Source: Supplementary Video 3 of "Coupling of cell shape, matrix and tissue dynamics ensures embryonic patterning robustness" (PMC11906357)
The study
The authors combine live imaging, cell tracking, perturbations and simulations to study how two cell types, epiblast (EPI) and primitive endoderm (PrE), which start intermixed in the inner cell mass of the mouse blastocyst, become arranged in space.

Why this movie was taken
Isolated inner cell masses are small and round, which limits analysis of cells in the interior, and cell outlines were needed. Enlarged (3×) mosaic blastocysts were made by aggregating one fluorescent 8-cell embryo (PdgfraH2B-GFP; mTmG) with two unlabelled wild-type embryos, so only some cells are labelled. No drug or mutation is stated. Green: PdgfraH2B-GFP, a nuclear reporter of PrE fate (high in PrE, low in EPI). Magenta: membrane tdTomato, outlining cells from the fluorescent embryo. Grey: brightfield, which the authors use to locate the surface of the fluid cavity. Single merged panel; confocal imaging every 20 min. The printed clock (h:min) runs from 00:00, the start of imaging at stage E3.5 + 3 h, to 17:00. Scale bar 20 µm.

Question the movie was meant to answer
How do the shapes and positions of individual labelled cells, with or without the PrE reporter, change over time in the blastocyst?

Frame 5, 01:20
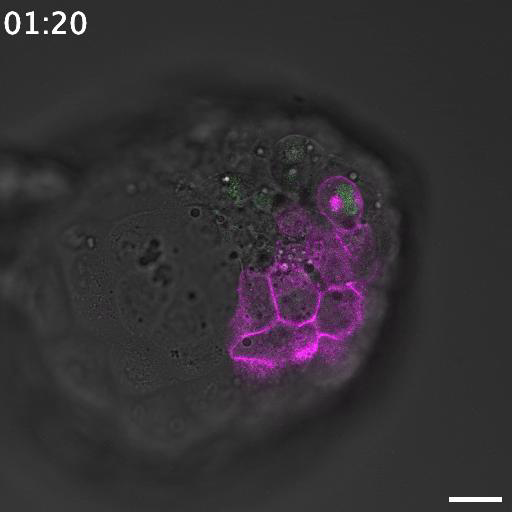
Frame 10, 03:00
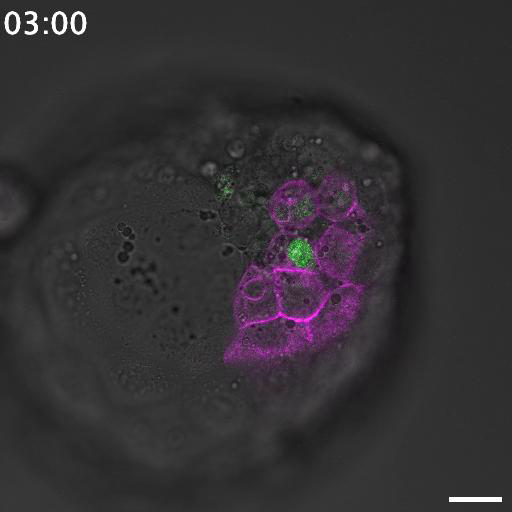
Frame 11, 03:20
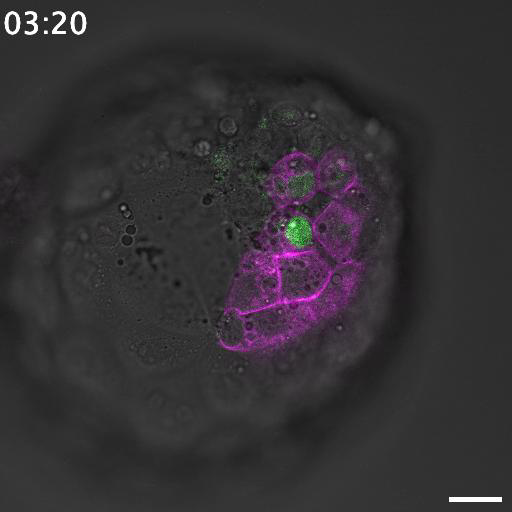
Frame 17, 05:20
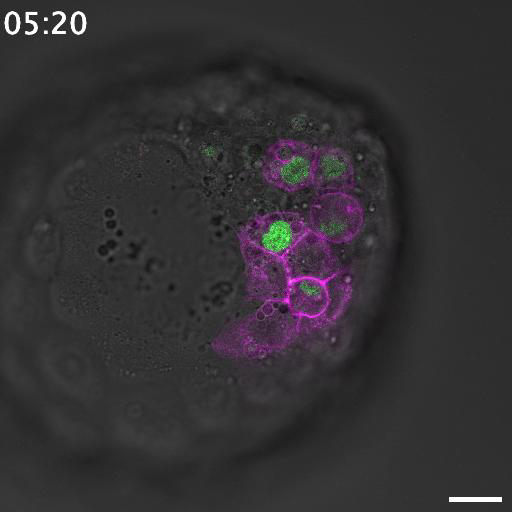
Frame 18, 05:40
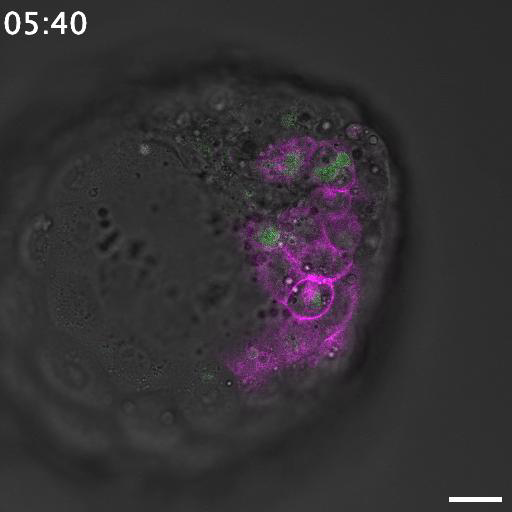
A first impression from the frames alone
Vesicle-rich cytoplasm faces the cavity before the sorting cell clearly arrives. Seen: from 02:20 membrane-labelled vesicles lie mainly on the cavity side of the reporter nucleus; by 05:20 this cytoplasm forms a wedge at the cavity edge with the nucleus behind. The notes from another plane report a pointed cavity-side edge from about 04:40. Inference: trafficking or a pre-apical domain could be oriented before stable cavity contact and could guide protrusion or prepare retention. Contact through an undetected thin process in 3D would instead make polarity a consequence of contact.

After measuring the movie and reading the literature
Vesicle-filled side turns cavity-ward before one cell arrives
In one mouse embryo cell that is sorting to the fluid cavity, the vesicle-rich cytoplasm lay on the cavity side of the nucleus about three hours before the visible cell edge reached the cavity, but the only other such cell measured did not do the same.

What failed or could not be tested comes first. Only 1 of 2 measurable primitive endoderm (PrE) cells shows the pattern; the other, 28-37 um from the cavity, has axes of 48-116 degrees. Three-dimensional contact, vesicle identity and any causal role cannot be tested in these single-plane movies. Vesicle enrichment could not be separated from nuclear position, because the key frames (02:20-03:00) have essentially no rear cytoplasm; elsewhere front/rear granularity is 0.9-1.5. I did not test how the angles respond to redrawn outlines or a different cavity direction.

What is seen: a PrE precursor must travel from inside the inner cell mass to the fluid cavity, and one such cell carries a vesicle-rich cytoplasm on its cavity side. It is the cell the authors follow in Video 5 and print in Fig. 3b; the movies share a plane at 03:00 and 03:20 (r = 0.98; figure). At 00:00-01:20 its cytoplasm lies sideways, 65-103 degrees from the cavity. From 02:00 it lies within 23 degrees, and within 35 degrees to 06:00. The visible edge is 5-11 um from the cavity at 02:20-03:20 and about 1 um at 05:00-05:20. So in the visible plane, orientation came before arrival.

Several measurements weaken this. The gap jumps from 5.3 to 10.6 um between neighbouring frames and nuclear area varies threefold, so section changes may contribute to the turn. Nucleus-to-tip distance does not clearly lengthen, and a pointed corner is already present at 02:00, so vesicle orientation is not shown to precede shape change. Some granules lie outside the labelled outline, and a reporter-low cell at the cavity edge also has vacuoles. One EPI cell is smoother and lacks the cluster, but it is not depth-matched.

The source paper already gives the general result: cavity-directed protrusions at all depths, aPKC near the leading edge, polarity independent of position, and curvature and laminin turning to the cavity by E3.75. This cell is best read as a live example of that front-rear polarity, with a rear nucleus and an organelle-filled front; passive geometry explains the vesicles equally well. Cubilin puncta around the nucleus at E3.5 suggest one possible vesicle identity. What is left as new is a nucleus-cytoplasm axis in a single cell. It would need 3D imaging of many PrE and EPI cells from before first contact.

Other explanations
1. Passive geometry: a rear-placed nucleus leaves all organelles in front. About 60% as an account of the vesicles; compatible with the best explanation. For: no rear cytoplasm at 02:20-03:00 and a 3.7-6.8 um offset before the turn. Against: does not explain the cavity direction.
2. Change of section or cell rotation explains the turn. About 35%. For: poor registration before frame 8 (r 0.59-0.70), varying nuclear area, jumping gap. Against: direction stable 02:00-06:00.
3. Contact first, through a thin process in another plane. About 20%. For: single planes, 5 um gap at 02:40, granules between tip and cavity. Against: in-plane gaps and the authors' line.
4. Chance: two cells measured and one faces the cavity. Not excluded.
5. Recovery after division: two GFP lobes at 00:20. About 15%; unresolved.
6. Degenerating cytoplasm. About 5%: the cell gains GFP and reaches the cavity.

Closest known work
PMC11906357 (opened, source; nearest): same cell and same direction of polarity, read from aPKC, protrusion, curvature and laminin. What is left as new is only the nucleus-cytoplasm axis and its vesicles, in one cell.
PMC6912163 (opened passages): vesicles secreted into intercellular space at E3.0; PrE-biased cells move to the lumen after it coalesces; its introduction says PrE cells polarise only at E3.75-4.0. No nucleus-vesicle axis in the passages read.
PMC6629654 (opened passages): Cubilin is punctate around the nucleus in cavity-side E3.5 ICM cells and subapical in PrE later. A possible vesicle identity; fixed tissue.
PMC8481250 (abstract only): V-ATPase and visceral endoderm polarity, later stage.
Nine searches gave no paper on vesicle orientation in live PrE precursors before contact.

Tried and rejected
Front/rear granularity as an enrichment test: failed, no rear cytoplasm at the key times. Automatic cavity edge from texture: too noisy, hand-read points used. Registration before frame 8: unreliable. Separating membrane vesicles by colour: limited by chroma compression. Upper PrE cell as a repeat: a large vacuole often lies to its left, but its axis came out against the claim. Not run: sensitivity of the angles to outline jitter and to a per-frame cavity direction, blinded outlines, and a depth-matched EPI control. Cannot be run on these files: 3D contact, vesicle identity, aPKC or F-actin timing in the same cell.

